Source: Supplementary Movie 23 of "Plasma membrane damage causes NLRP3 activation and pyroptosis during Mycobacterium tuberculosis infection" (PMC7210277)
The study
The authors use live single-cell imaging of human THP-1 macrophages to study how Mycobacterium tuberculosis and other triggers affect host membranes, the NLRP3 inflammasome and cell death.

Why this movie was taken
It is a comparison with a non-bacterial, non-particulate NLRP3 trigger. The cells are stimulated with LPS and nigericin, a potassium ionophore; no bacteria are added. Confocal time-lapse, shown as three panels of the same field, one marker each. Left, green: mNeonGreen-ALG-2, a calcium-binding protein used as a reporter of plasma membrane damage, where it is recruited locally. Middle, magenta: Gal3-mScarlet (galectin-3), which binds glycosylated proteins exposed when phagosomes or lysosomes rupture. Right, grey: ASC-mIRFP670, an inflammasome adaptor that gathers into a compact speck when an inflammasome assembles. The printed clock runs from 0.0 to 15.0 min over 31 frames, about 30 s apart; whether 0.0 is the moment nigericin was added is not stated. Scale bar 10 µm.

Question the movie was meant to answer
Does the distribution of each of the three reporters change during LPS and nigericin treatment, and if so, when and where in the cell?

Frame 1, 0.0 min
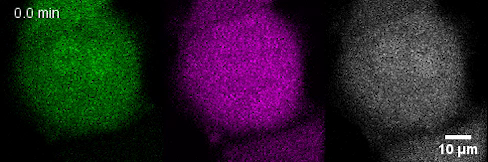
A THP-1 macrophage fills most of the field, with parts of neighbouring cells at its edges, and it carries the machinery to turn ion loss into inflammation. LPS primes such cells by raising NLRP3 and pro-IL-1β; nigericin then exchanges potassium for protons across membranes, and in other work the fall in cytosolic potassium activates NLRP3. Active NLRP3 nucleates ASC, which polymerises into a single speck that activates caspase-1, and gasdermin D pores can follow. The other two reporters test whether membranes are injured along the way: ALG-2 should gather where calcium enters through a damaged plasma membrane, and galectin-3 should form puncta on ruptured lysosomes, whose lumenal glycans it otherwise cannot reach.

At this moment the main cell shows no sign of either injury or inflammasome assembly. ASC forms no speck, so its pool is still soluble, and ALG-2 forms no patch at the cell edge. Both are somewhat concentrated, about 1.2 to 1.5 times over the nearby cytoplasm, in two broad rounded areas that galectin-3 barely marks; these are probably two nuclei or two lobes of one. Galectin-3 has no convincing puncta in the cell body, only a faint rounded patch at the lower margin, more likely a small protrusion than a lysosome. Small or out-of-plane foci could be lost in this noise. The lower neighbour has galectin-3 and ASC but very little ALG-2 signal, probably from uneven reporter expression, so it can report poorly on plasma membrane damage.

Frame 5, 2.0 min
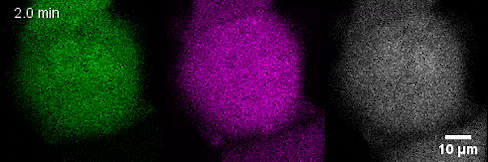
The macrophage stays in its pre-assembly state over these two minutes. ASC remains spread through the cell, with no speck and no loss of the diffuse signal. The second point matters because, in other work, a speck draws in most of a cell's soluble ASC within minutes, so even a mature speck outside the focal plane should dim the cytosol. NLRP3 has therefore probably not yet triggered ASC polymerisation here. Potassium may already be leaving the cell, but none of these reporters would show it.

The membranes also give no sign of injury. ALG-2 forms no lasting patch at the cell edge, galectin-3 shows no punctum in the cell body that persists from one time point to the next, and the cell keeps its outline without obvious swelling or blebbing. If nigericin is already acting, its ion exchange has not caused damage detectable at this noise level; if it was added only just before, or not yet, this is simply baseline.

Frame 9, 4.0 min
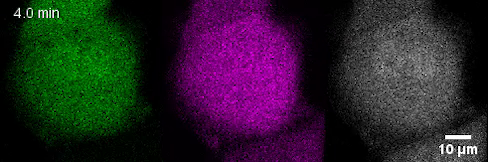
The macrophage still has not assembled an inflammasome by 4 min. ASC stays in solution, with neither a speck nor the cytosolic dimming that a speck elsewhere in the cell should cause. The two broad areas richer in ASC and ALG-2 keep the same place and contrast throughout this interval, although noise hides them in some single images. That steadiness is what nuclei would give; clustering ASC should sharpen and brighten.

ALG-2 gathers in no lasting patch at the plasma membrane, and galectin-3 forms no new puncta in the cell body. The faint galectin-3 patch at the lower margin, beside the neighbour, persists without clear sharpening or brightening, so it is still more likely a small protrusion than a freshly ruptured lysosome.

The cell's outline shifts slightly, within what ordinary motility or drift could produce. Any ionic change under way therefore remains upstream of what these reporters detect.

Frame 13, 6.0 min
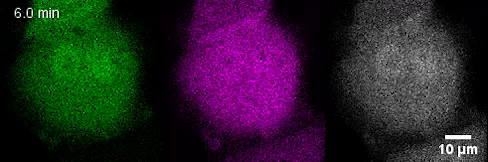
The macrophage still shows no inflammasome assembly at 6 min: ASC has formed no speck and the cytosol has not dimmed, so most of its ASC is presumably still soluble. ALG-2 builds no lasting patch at the plasma membrane, and galectin-3 shows only flickering grain in the cell body, with no sign of lysosomal rupture.

The two areas rich in both ALG-2 and ASC have held their place since the start, and ALG-2 dips at the centre of at least one of them, as it would around a nucleolus. This makes two nuclei, or a deeply lobed one, the best reading, since both proteins can be nuclear in other work; they are far too broad and steady for a speck.

The galectin-3 patch at the lower margin now stands out as a rounded body. At roughly 4 µm it is large for a lysosome, and it also contains some ALG-2 and ASC, as a small bleb or protrusion of cytoplasm would. One such body is not enough to say the cell has begun blebbing.

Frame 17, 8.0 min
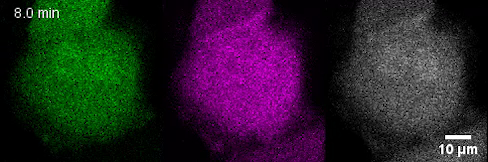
The macrophage still holds its ASC in the unassembled form at 8 min, with no speck anywhere in the imaged plane. Its cytosolic ASC has not fallen; it is about a tenth brighter than at the start, and ALG-2 and galectin-3 have crept up by similar amounts while the neighbours changed by only a few per cent. A rise shared by three unrelated proteins points to geometry rather than recruitment: the cell may have thickened slightly in this plane, or lost a little water along with potassium, and these images cannot tell which. No hidden speck is draining the cytosol.

ALG-2 gathers in no lasting patch at the plasma membrane, and galectin-3 in the cell body still shows only grain that does not persist. The rounded galectin-3 body at the lower margin stays visible through 8 min without brightening, which fits a small protrusion better than a ruptured lysosome. The lower margin looks slightly broader at 8 min, too little to be read as swelling. If nigericin is already acting, its effect remains below what these reporters can show.

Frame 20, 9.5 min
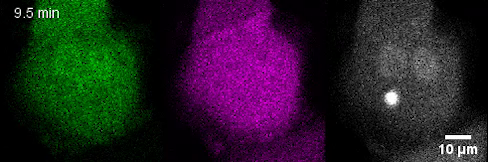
The macrophage assembles its inflammasome: ASC nucleates at a single cytoplasmic site between 8.0 and 8.5 min, and the irregular focus grows into a bright, rounder speck by 9.5 min. One site that keeps growing without rivals fits prion-like polymerisation, in which the first seed, probably NLRP3 activated by potassium loss, captures soluble ASC faster than new seeds form. The cell's cytosolic ASC falls by about a quarter as the speck grows, while its ALG-2 and galectin-3 hold and the upper neighbour's ASC does not change, so this is recruitment from the existing pool rather than a focus change. Recruitment is still under way at 9.5 min.

The two nuclear areas lose little ASC and now stand out above the draining cytosol, strengthening the nuclear interpretation; nuclear ASC probably has to exit before it can join the speck. In the authors' companion nigericin movie of a gasdermin D knock-down cell, ASC also stays longer in two nuclei, so this lag probably does not depend on gasdermin D pores.

Galectin-3 forms no puncta at or near the speck and ALG-2 no patch at the cell edge, so assembly proceeds without lysosomal rupture or plasma membrane damage detectable in this plane. The speck does not itself show caspase-1 activity or gasdermin D pores.

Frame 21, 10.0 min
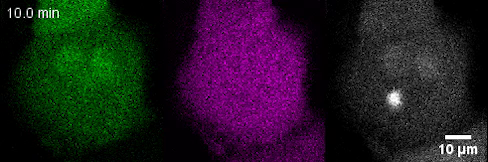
The macrophage enters a new phase within about 1.5 to 2 min of speck nucleation: all three reporters drop together in its cytosol within half a minute. ALG-2 falls by about 26%, galectin-3 by about 19%, and the remaining diffuse ASC by about 27%, while the upper neighbour changes little, so the boundary between the cells shows. This argues against bleaching. ALG-2 falls much less in the two nuclei, as expected if that pool lags behind a cytosolic loss, and this also argues against a simple focus change.

The cell widens at the same time, its edge moving outward by roughly 1 µm on one side, although a small drift may contribute. Swelling with dilution, perhaps with protein leaking out, explains a loss shared by all three better than ALG-2 moving to membrane, and no ALG-2 patch is visible at the imaged edge. Caspase-1 opening gasdermin D pores is a plausible cause; in mouse macrophages, swelling begins as the membrane becomes permeable and GFP loss follows 4 to 5 min later (PMC5682879). Neither caspase-1 nor the pores are reported here, and one interval cannot separate dilution from leakage.

Galectin-3 still forms no puncta. The speck persists, slightly softer in outline, while the nuclei lose ASC, consistent with nuclear ASC continuing to drain toward it.

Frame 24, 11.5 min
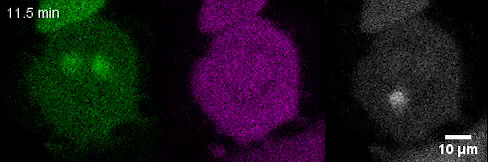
The macrophage is at its widest at 10.5 min, then rounds up and pulls back from both neighbours, opening gaps that were closed at 10.0 min. By 11.5 min its galectin-3 profile is about an eighth narrower than at 10.0 and has a smooth edge. A brief expansion followed by contraction fits early pyroptosis: in other macrophages, swelling precedes loss of membrane integrity and the volume then contracts (PMC6294780). A rounding cell that loses adhesion while growing taller could look similar.

Cytosolic ALG-2 and galectin-3 both fall further and then level off by about 11 min, roughly 40% and 34% below their values at 9.5 min, while the upper neighbour stays bright. Losses this similar fit dilution or leakage of soluble protein better than ALG-2 moving alone. As the cell body withdraws, however, a faint ALG-2 layer remains over part of the ground it leaves, where galectin-3 and ASC almost vanish; ALG-2 may be bound to membrane left behind or ballooning outward. The small galectin-3 body at the lower margin stays in place and does not fade, so it probably no longer shares the cell's cytosol, or belongs to the neighbour.

Nuclear ALG-2 keeps its brightness while the two profiles shrink to less than half their combined area, through condensation or a changed optical section. ASC fades from them, consistent with continued drainage. The speck blurs and dims after 10.5 min, probably shifting in depth as the cell rounds rather than disassembling. Galectin-3 still forms no puncta.

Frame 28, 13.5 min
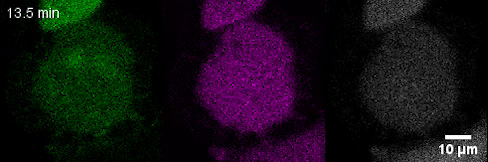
The macrophage continues to round up and probably rises, carrying its speck and probable nuclei out of the imaged plane. The speck blurs and fades at 12.0 min, is a faint haze at 12.5 and is gone by 13.0. Diffuse ASC does not recover as it would if the speck were dissolving, which supports my earlier reading of a shift in depth. Release of the speck from the cell is possible but is not seen.

The two nuclear ALG-2 areas fade more slowly and are only faint by 13.5 min. Nuclear ALG-2 may also be equilibrating with the depleted cytosol, so their loss need not be only a depth effect.

The cell body's profile shrinks by about a fifth and its gap with the lower neighbour widens, consistent with continuing loss of adhesion. Cytoplasmic galectin-3 changes little over these two minutes, arguing against wholesale rupture now, though the earlier loss and small gasdermin D pores are not excluded. Around the shrinking body, the faint ALG-2 layer persists out to roughly the cell's former outline, at about 15% of the cytosolic level, where galectin-3 is near 3% and ASC lower still. This is probably membrane that keeps ALG-2 as the cytoplasm withdraws; calcium-dependent binding at damaged membrane would do this, but it is only a guess. Galectin-3 forms no persistent puncta; injury elsewhere in depth could be missed.

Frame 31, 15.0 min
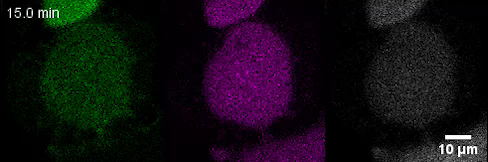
The macrophage keeps contracting slowly and ends the movie rounded, with its inflammasome out of view. Its margin draws inward, mainly on one side, while a thin galectin-3 strand still reaches toward the lower neighbour, probably a retraction fibre. Diffuse ASC stays low with no speck, so nothing suggests that the speck has dissolved. The nuclear ALG-2 areas fade into the cytosol by the end, through depth or equilibration.

The faint ALG-2 layer still surrounds the contracted body, with a slightly brighter tuft at the strand's base, and galectin-3 and ASC remain nearly absent from its clearest side. ALG-2 here slightly exceeds the lower neighbour's weak signal, so autofluorescence of such a thin layer is unlikely. Selective ALG-2 on retracted or ballooned membrane is the only hint of plasma membrane damage in this movie, and it is too dim and late to count as proof. Cytosolic galectin-3 falls by a further sixth, without lasting puncta, so neither lysosomal rupture nor complete lysis is detected.

Overall, ASC assembles first, at 8.0–8.5 min; a shared loss of all three diffuse reporters follows at 10 min, and contraction after 10.5 min. By the end cytosolic ALG-2 and galectin-3 have each lost close to half their signal. In this plane, lysosomal rupture is not seen before assembly. Gasdermin D pores could explain the later changes, but remain untested here. The neighbours show no speck in view, so the response is not synchronous.

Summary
Nigericin lets potassium leave the cell; in other work this activates NLRP3, which makes soluble ASC polymerise into a caspase-1-activating speck. From 0.0 to 8.0 min the main macrophage shows no response: ASC and ALG-2 fill the cytosol and two probable nuclei, galectin-3 is diffuse, and all three only creep up by about a tenth. Between 8.0 and 8.5 min ASC nucleates at one cytoplasmic site. By 9.5 min the speck is bright and has taken about a quarter of the cytosolic ASC; the nuclei empty later. At 10.0 min diffuse ALG-2, galectin-3 and ASC all drop together as the cell briefly widens. After 10.5 min it rounds, pulls away from its neighbours and contracts until 15.0 min, leaving a faint layer of ALG-2 around it. The speck blurs and leaves view by 13.0 min without diffuse ASC recovering, so it probably moved out of focus. About half the cytosolic galectin-3 remains, arguing against complete lysis. Gasdermin D pores and early pyroptosis could explain the changes after the speck, but neither is measured. The neighbours show no speck in view.

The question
Partly answered. ASC changes clearly: it is diffuse through 8.0 min, becomes one cytoplasmic speck at 8.0–8.5 min and keeps draining the cytosol to about 10.5 min. ALG-2 changes only after the speck: its cytosolic signal falls by about 26% at 10.0 min and by half at 15.0 min, leaving the probable nuclei standing out until about 13.5 min. It forms no patch before or during assembly; a faint ALG-2-selective layer outside the contracting body from about 11.5 min may be membrane recruitment, but is too weak to call damage. Galectin-3 falls almost in parallel, by about 46% in all, without lasting puncta, so lysosomal rupture is not detected before or after assembly. Only one responding cell, one noisy plane, an unstated nigericin time and no untreated control are available, so small or out-of-plane injury cannot be excluded.

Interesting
1. ALG-2 and galectin-3 leave the cytosol together, as soluble proteins would by dilution or leakage, yet ALG-2 alone lingers around the shrinking body, at 15–20% of its cytosolic level against 3–5% for galectin-3. It may be bound to calcium-exposed membrane left behind or ballooning out. The parallel loss is clear, the layer faint but persistent, its cause uncertain. Z-stacks with a membrane dye and a calcium sensor, with and without gasdermin D or external calcium, would test this.

2. The two probable nuclei lose ASC after the cytosol does, and ALG-2 later still. Nuclear export could limit the final supply of ASC to the speck. The authors' gasdermin D knock-down cell on nigericin also keeps nuclear ASC for minutes after the speck, so the lag probably does not need pores. I am fairly sure these areas are nuclear; the depth shift confounds the later timing. A nuclear marker, z-stacks and an export inhibitor would help.

3. The macrophage briefly widens, then contracts and detaches, within minutes of the speck. The companion imiquimod cell also contracts, by nearly 30%, after its own speck, which favours a consequence of the inflammasome over a direct nigericin effect. Contraction is clear, its cause open. The upper neighbour's edge also retracts without a visible speck, favouring caution. Volume imaging with a caspase-1 inhibitor, and in ASC- or NLRP3-deficient cells, would separate these.

